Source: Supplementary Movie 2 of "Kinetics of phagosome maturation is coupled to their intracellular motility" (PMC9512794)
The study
The authors feed 1 µm sensor beads coated with IgG to RAW264.7 mouse macrophages and follow single phagosomes, measuring their movement together with acidification or fusion with lysosomes. Magnetic tweezers are used to change how phagosomes move.

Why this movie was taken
It is the magnetic manipulation case, with the pulling force directed towards the nucleus; a companion movie has no magnetic force. The magnetic beads carry the donor dye Alexa568 (magenta, donor emission). Lysosomes were loaded beforehand with BSA-Alexa647-biotin, the acceptor. Cyan is the FRET channel (donor excitation, acceptor emission); it rises when donor and acceptor come close together, but uncorrected it also picks up some direct signal from each dye. Whether the movie is corrected for this is not stated. Epi-fluorescence, one panel, 4 s per frame; the printed clock (min:s) runs from 00:00 to 13:56. Scale bar 5 µm. The position of the magnet tip, the time the force starts and the cells' activation state are not stated for this movie.

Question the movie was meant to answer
Does the FRET signal at a magnetically pulled bead change over time, and how does this relate to the bead's movement?

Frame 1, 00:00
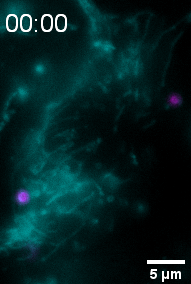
A macrophage engulfs an IgG-coated bead through its Fcγ receptors and encloses it in a phagosome. In other work, dynein and kinesin carry phagosomes along microtubules, with net inward travel bringing them to the lysosome-rich region near the nucleus. There, tethers and SNAREs drive fusion, delivering hydrolases and other lysosomal contents. Here the delivered cargo is the preloaded acceptor BSA. If it reaches the bead surface, probably by its biotin binding there, the Alexa568 donor should transfer energy to it. Pulling the bead toward the nucleus tests whether imposed transport alters that delivery.

The lysosomal network is already well loaded: the FRET channel shows long, thin tubules, small vesicles and dense, hazy masses. Since these lie away from any donor, their signal is probably directly excited acceptor rather than FRET. Such tubular lysosomes are typical of activated macrophages, but activation is not stated here.

One bead sits beside the dense lysosomal region and another lies far out in the sparse periphery; a third, faint one is probably out of focus. The bead near the lysosomes carries somewhat more FRET-channel signal, but it is also brighter in donor, so bleed-through or overlying lysosomes could explain this. Neither uptake, fusion nor the nucleus's position can be established yet.

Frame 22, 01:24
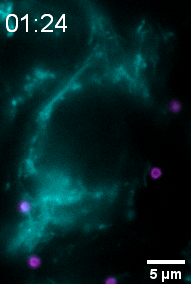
The phagosome beside the lysosomal mass cannot yet be shown to have received lysosomal cargo. From 00:48 its bead gains FRET-channel signal relative to the Alexa568 donor, and by 01:24 the donor has dimmed, as acceptor BSA reaching the bead surface would predict. The peripheral bead, far from the dense lysosomes, does the same in the same seconds: its FRET-channel signal also steps up to about a third of donor, and its donor also dims by about half. This shared step coincides with a change of focal plane, which probably explains most of it. By 01:24 the lysosome-side bead is only slightly ahead, and overlying lysosomes could account for that.

The fine tubules largely disappear with the focal change, so this is not evidence that the network collapsed. The new plane shows lysosomes bordering a large, smooth dark region, probably the nucleus, and confirms that the faint bead was out of focus.

The lysosome-side bead moves only about 1.1 µm, not clearly toward that region. Two other beads shift the same way by about 0.9 and 1.6 µm, while a newly focused bead on the cell's far side shifts the opposite way. Drift or cell movement may contribute, so magnetic transport is not yet demonstrated.

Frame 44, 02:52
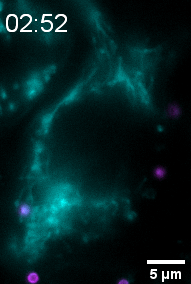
The phagosome beside the lysosomal mass now probably carries some acceptor BSA: from about 01:40 its FRET-channel signal is roughly half of donor and stays near there, while the other in-view beads remain at about 0.3 or less, probably bleed-through. The blurred peripheral bead falls back over the same time, so a shared focus change no longer explains the difference, although overlying lysosomes still could.

Its bead dims around 01:52 and 02:24, then recovers by 02:36. In the first dip the peripheral bead dims and recovers with it, so the focal plane probably shifted; cargo exchange is not needed to explain it.

The phagosome stays within about half a micron, with no sustained travel toward the presumed nucleus. It is either tethered, probably by cytoskeleton and neighbouring membranes, or not being pulled strongly. Meanwhile a donor-dominated bead below moves steadily about 2 µm away from the lysosomes, and another near it shifts sideways, so uniform drift cannot explain these movements. The first stays donor-dominated even when in focus as a ring; whether they are inside cells remains unclear.

The lysosomes keep remodelling: the dense cluster becomes more concentrated beside the presumed nucleus, and fine tubules become visible near the FRET-positive bead. They could offer further fusion partners, but contact is not resolved.

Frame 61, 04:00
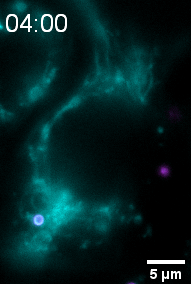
The phagosome beside the lysosomal mass has begun to travel. It moves about 2.3 µm toward and along the dense lysosomal cluster in 68 s, so any earlier tethering was temporary. The other in-view beads and the lysosomal network shift less or in other directions, arguing against simple drift. The path skirts the presumed nucleus and barely shortens the distance to it. Its pace, roughly 0.03 µm/s, is close to that of unpulled phagosomes in other macrophages, which average about 0.03–0.04 µm/s over half-minute runs (PMC5719076). Magnetic pull, motors or both could therefore drive it, and speed does not separate them.

This travel brings no clear FRET gain. The bead and the lysosomes around it both brighten in the FRET channel, but with that surrounding light allowed for, the bead's signal stays at about half of donor. By 03:36 the bead is in focus and the signal outlines its rim, supporting acceptor BSA already on its surface. A second far-side bead also focuses to a ring then, while the peripheral bead stays blurred; the focused one remains donor-dominated at about 0.3, so focus alone is a poor explanation. No individual fusion is resolved.

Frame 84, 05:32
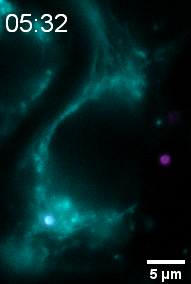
The phagosome has pressed into the dense lysosomal cluster, and its bead gains FRET-channel signal strongly, consistent with acceptor BSA delivery by lysosomal fusion. Relative to donor the signal roughly doubles, from about half, still seen on the focused rim at 04:32, to about equal by 05:20. The order is informative: the bead moved only about 0.2 µm between 04:00 and 04:48, when the rise had already begun, and most of the gain was complete before its fastest step, roughly 0.7 µm between 05:16 and 05:32. Close, prolonged contact with lysosomes may therefore matter more than fast transport. Signal from overlying lysosomes remains an alternative, especially now that the bead lies within the cluster; blurring at 04:16 and the later loss of its crisp rim also make its surface signal harder to isolate.

The final step modestly shortens the distance to the presumed nucleus. Its stop-and-go pattern could reflect crowding giving way under magnetic load, or intermittent motor pulling. The second far-side bead instead moves about 1.5 µm at nearly right angles, mostly before 05:00, and stays donor-dominated, so neither shared drift nor one uniform pull explains both. The original peripheral bead is only a faint blur for most of this time.

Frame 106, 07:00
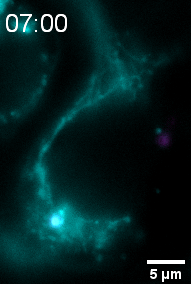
The phagosome gains only modestly more FRET-channel signal while acceptor-rich compartments gather beside it. One very bright compartment has no evident donor, so it is likely a heavily loaded lysosome; it stands out by 06:00 about 2.4 µm from the bead. It stays roughly 2 µm away until 06:44, with smaller acceptor-positive spots in the gap from about 06:36. By 07:00 the gap is about 1.5 µm and the compartment looks smaller. Kiss-and-run or tubular transfer would fit, but no connection is resolved.

The bead's sudden brightness at 07:00 comes largely from refocusing after its blur: donor and FRET channel rise together. Relative to donor, FRET climbs only from about 1.0 to 1.2, mostly before 06:44. The FRET display is clipped at the bead by 07:00, so a late delivery could be hidden. The bead's net shift is roughly 0.9 µm, about half of it after 06:44, toward the compartment and presumed nucleus. Travel and FRET gain are again not tightly linked.

The moving far-side bead travels about 2.5 µm steadily to beside an acceptor-positive vesicle, without visible FRET gain, though it is defocused.

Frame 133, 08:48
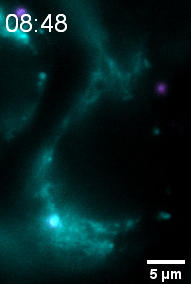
The phagosome in the lysosomal cluster has probably become lodged, keeping the acceptor BSA it received: it shifts under half a micron net, and its FRET-channel signal stays high. At 07:20 the focused bead shows an acceptor-rich rim, supporting cargo at its surface. A bright compartment abuts it again at 08:12 after being indistinct, fitting repeated contact with a lysosome. Whether more cargo was transferred cannot be judged, because the FRET display is clipped at the bead and it blurs by 08:32. High FRET therefore persists without transport.

The moving far-side bead now travels nearly 7 µm along the cell margin toward the other lysosomal network, at about 0.06 µm/s, faster than the lodged phagosome has moved so far. At 07:20–07:36 a thin acceptor-positive tubule reaches it from that network, and the bead then moves along much the same course. This suggests it is inside the cell on a microtubule-guided path, though the tubule could merely overlap it. It leaves its neighbouring vesicle and the blurred, nearly still peripheral bead behind, excluding drift. From 07:36 its FRET-channel share rises modestly, from about 0.3 to over 0.4 of donor, possibly early acceptor delivery; focus changes leave this uncertain.

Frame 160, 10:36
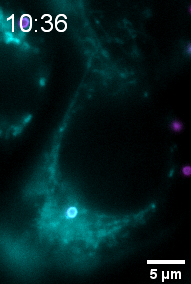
The FRET-positive phagosome is moving again, so its lodging was temporary, and this is its clearest travel toward the presumed nucleus so far. It covers about 2.7 µm in 108 s, fastest after 10:00, from the edge of the lysosomal mass into its inner side. Most trackable lysosomes around it shift much less, in varied directions, excluding simple drift. Its pace is within the range of unpulled phagosomes, so magnetic drag and dynein both remain possible.

An acceptor-rich compartment clings to the bead from 09:24 to 10:00 and travels with it, suggesting a docked lysosome. It is gone by 10:36, when the focused rim is not measurably richer in FRET signal relative to donor than at 10:00. Fusion, detachment or defocus could each remove the compartment, and clipping of the FRET display could hide a gain.

The moving far-side bead turns away from the other network and travels about 6 µm to the field edge, weakening my guided-path idea. Its FRET-channel signal climbs from about 0.4 to roughly 0.8 of donor, mostly after 09:40, while two neighbouring beads stay near 0.25. That favours acceptor delivery to a second phagosome, though the bead is blurred and lies in a haze of acceptor signal.

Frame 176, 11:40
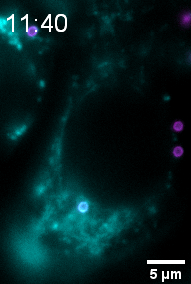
The FRET-positive phagosome keeps advancing along the inner edge of the lysosomal mass, beside the presumed nucleus, without clear FRET gain. It moves about 1.6 µm at a fairly steady 0.025 µm/s. Many lysosomes behind it shift about 1 µm in nearly the same direction as they loosen into separate clumps, so part of the motion is shared cytoplasm, and neither magnetic drag nor dynein is singled out.

A short acceptor-positive tubule projects ahead of the bead at 10:48–10:56, then disappears. It could be a docking lysosome or membrane drawn from the phagosome. Fusion is not supported: from 11:08 the still-focused rim loses a little FRET-channel signal relative to donor. Fewer overlying lysosomes probably explain part of this; acceptor bleaching or proteolytic release could contribute.

A second phagosome has probably acquired acceptor BSA. The bead that travelled along the far margin sharpens near the field edge around 11:08, and its FRET-channel signal nearly equals donor, against about 0.3 in two donor-dominated beads in the same view. Its acceptor signal therefore persists outside the earlier blur, though some haze remains. One donor-dominated bead moves about 2.5 µm along the far margin after 11:08, while its neighbour stays almost still. Both focus to rings near small lysosomes without FRET gain, so proximity alone does not generate the signal.

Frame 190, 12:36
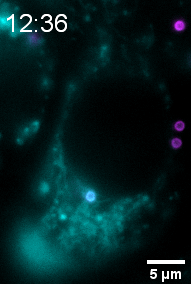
The FRET-positive phagosome keeps moving along the border of the presumed nucleus, again without extra acceptor delivery. It covers about 1.7 µm in 56 s (0.03 µm/s) without an obvious pause, and now sits at the leading edge of the lysosomal mass. Its FRET-channel signal stays high, with no clear gain relative to donor; softer focus from 12:16 hides small changes. Because the signal persists with fewer lysosomes around the bead, acceptor retained at its surface explains it better than overlying light.

Much of this motion may be shared. A bright lysosome about 4 µm away ends roughly 1.5 µm further in nearly the same direction, and many others in the mass advance about 1 µm that way too, while a vesicle at the cell's flank shifts only about 0.5 µm. The bead could be dragging linked cytoplasm, or local cytoplasm could be flowing, so magnetic pull on the bead alone is not established.

On the far margin, one donor-dominated bead moves about 1.1 µm toward its nearly still neighbour. Both stay donor-dominated, so movement alone does not raise FRET.

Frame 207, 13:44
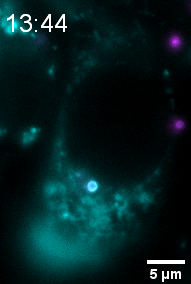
The FRET-positive phagosome advances about 1.3 µm toward the presumed nucleus at a fairly even 0.02 µm/s, somewhat slower than before but without a clear stop. The bright lysosome nearby and the flank vesicle do not follow it, yet lysosomes farther along the nuclear border advance about as far, or farther, in nearly the same direction. Part of the cytoplasm therefore still moves with the bead, and flow, magnetic drag and dynein all remain possible. The nuclear border seems to recede ahead of the bead, so the slower pace could reflect resistance from the nucleus, though focus changes make that edge uncertain. A faint, blurred donor and FRET glow on the bead's flank may be another bead out of focus.

Its FRET-channel signal rises relative to donor, most clearly by 13:44, when the focused bead is richer in FRET than at 13:00. No lysosome visibly docks, so this probably reflects small fusions or further acceptor binding; acceptor light from outside the focal plane could contribute.

On the far margin, one donor-dominated bead moves about 2 µm to meet its neighbour and then blurs, while the upper bead moves the opposite way. Mutual attraction of magnetised beads could draw the close pair together. None gains FRET, so bead movement alone still does not produce the signal.

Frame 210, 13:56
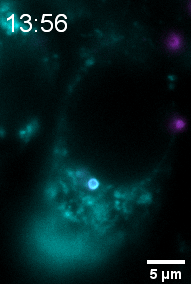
The FRET-positive phagosome keeps its acceptor BSA as it inches closer to the presumed nucleus. It moves about 0.3 µm in 12 s, at roughly the pace of the previous minute, so my suggested nuclear resistance has not stopped it; a single shorter last step is too little to show a halt. A bright lysosome in the mass shifts sideways by a similar distance and the nearest far-margin bead barely moves, so drift does not explain the advance.

The focused bead shows a sharp, FRET-rich rim with no clear further gain, supporting acceptor at its surface. The far-margin beads in view stay donor-dominated.

Over the movie, this phagosome's FRET signal rises in steps. The largest began while it was nearly still inside the lysosomal cluster, while its first sustained run brought no clear gain. Residence among lysosomes, probably with repeated fusion, fits better than movement alone. A second phagosome also gained FRET after a long run along the far margin, in a different direction, so movement and delivery can accompany each other. Magnetic transport may bring a phagosome to lysosomes, but with the force timing unknown, this movie cannot show that force causes delivery.

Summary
The macrophage's Fcγ receptors normally take up an IgG-coated bead, and its phagosome matures by fusing with lysosomes. Acceptor BSA delivered to the bead surface should then accept energy from the Alexa568 donor. One phagosome here behaves that way. It starts donor-dominated beside the lysosomes (00:00). A first rise at 00:48 is shared with a distant bead and coincides with a focal change, but from about 01:40 its FRET-channel signal is half of donor, above the roughly 0.2–0.3 of donor-dominated beads. It stays there during its first run (02:52–04:00), then roughly doubles inside the lysosomal cluster between 04:32 and 05:20, and climbs modestly to about 06:40. It lodges until 08:48, keeping its signal. Its most sustained travel follows, about 7 µm net from 08:48 to 13:56, along and toward the presumed nucleus, partly shared with the surrounding lysosomes. The FRET display is clipped from about 07:00 to 11:00; afterwards FRET dips slightly and rises again by 13:44. Net displacement is about 9 µm, stop-and-go, with runs near 0.03 µm/s. A second bead travels more than 15 µm along the far margin and goes from donor-dominated to FRET-rich by 11:08. Other beads move but stay donor-dominated.

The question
Partly. The FRET-channel signal at the pulled bead clearly rises: compare 00:00 with 04:00 and 05:32, and note the rim persisting at 11:40 and 13:56. Overlying lysosomes and bleed-through are not fully excluded. Its relation to movement is loose. The main gain began with almost no movement (04:32–04:48), while the run at 02:52–04:00 and travel from 10:36 to 12:36 brought no clear gain. The second bead gained FRET after and during long travel, whereas other moving beads did not. Lysosomal encounter probably matters more than movement itself. Speed does not reveal the magnet: unpulled phagosomes in other macrophages average 0.03–0.04 µm/s in half-minute runs (PMC5719076), and a bead in the companion movie without force reaches similar speeds. That unpulled bead also becomes FRET-rich, more gradually, over about 5–13 min. With one main bead in each movie, and force timing and magnet position missing here, this movie cannot show that pulling caused or hastened delivery.

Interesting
1. A donor-dominated bead sits against another lysosomal mass, apparently in a neighbouring cell (08:48, 11:40). Closeness to lysosomes may therefore not suffice: that phagosome could be immature, or the bead not internalised. Moderately sure of the contrast, unsure of its cause. Test with outside-bead antibody staining and LAMP1 or Rab7 reporters.

2. Lysosomes change from long tubules (00:00) to mostly rounded clumps around the phagosome (11:40, 13:56). This could reflect fission during maturation, light stress or mechanical load. Low confidence: the tubules vanish with a focal change and reappear briefly at 04:20 when the plane shifts again, so depth explains at least part. Test with z-stacks, with and without beads, force and illumination.

3. Acceptor-rich compartments gathered beside the phagosome and one shrank as it came close (06:00–07:00), another abutted it (08:12), and one travelled with it before disappearing (09:24–10:36). Partial or repeated fusion is possible; low confidence, since no connection was resolved and clipping hides any FRET step. Test with unclipped, fast volumetric imaging of membrane and content markers, plus SNARE or HOPS depletion.

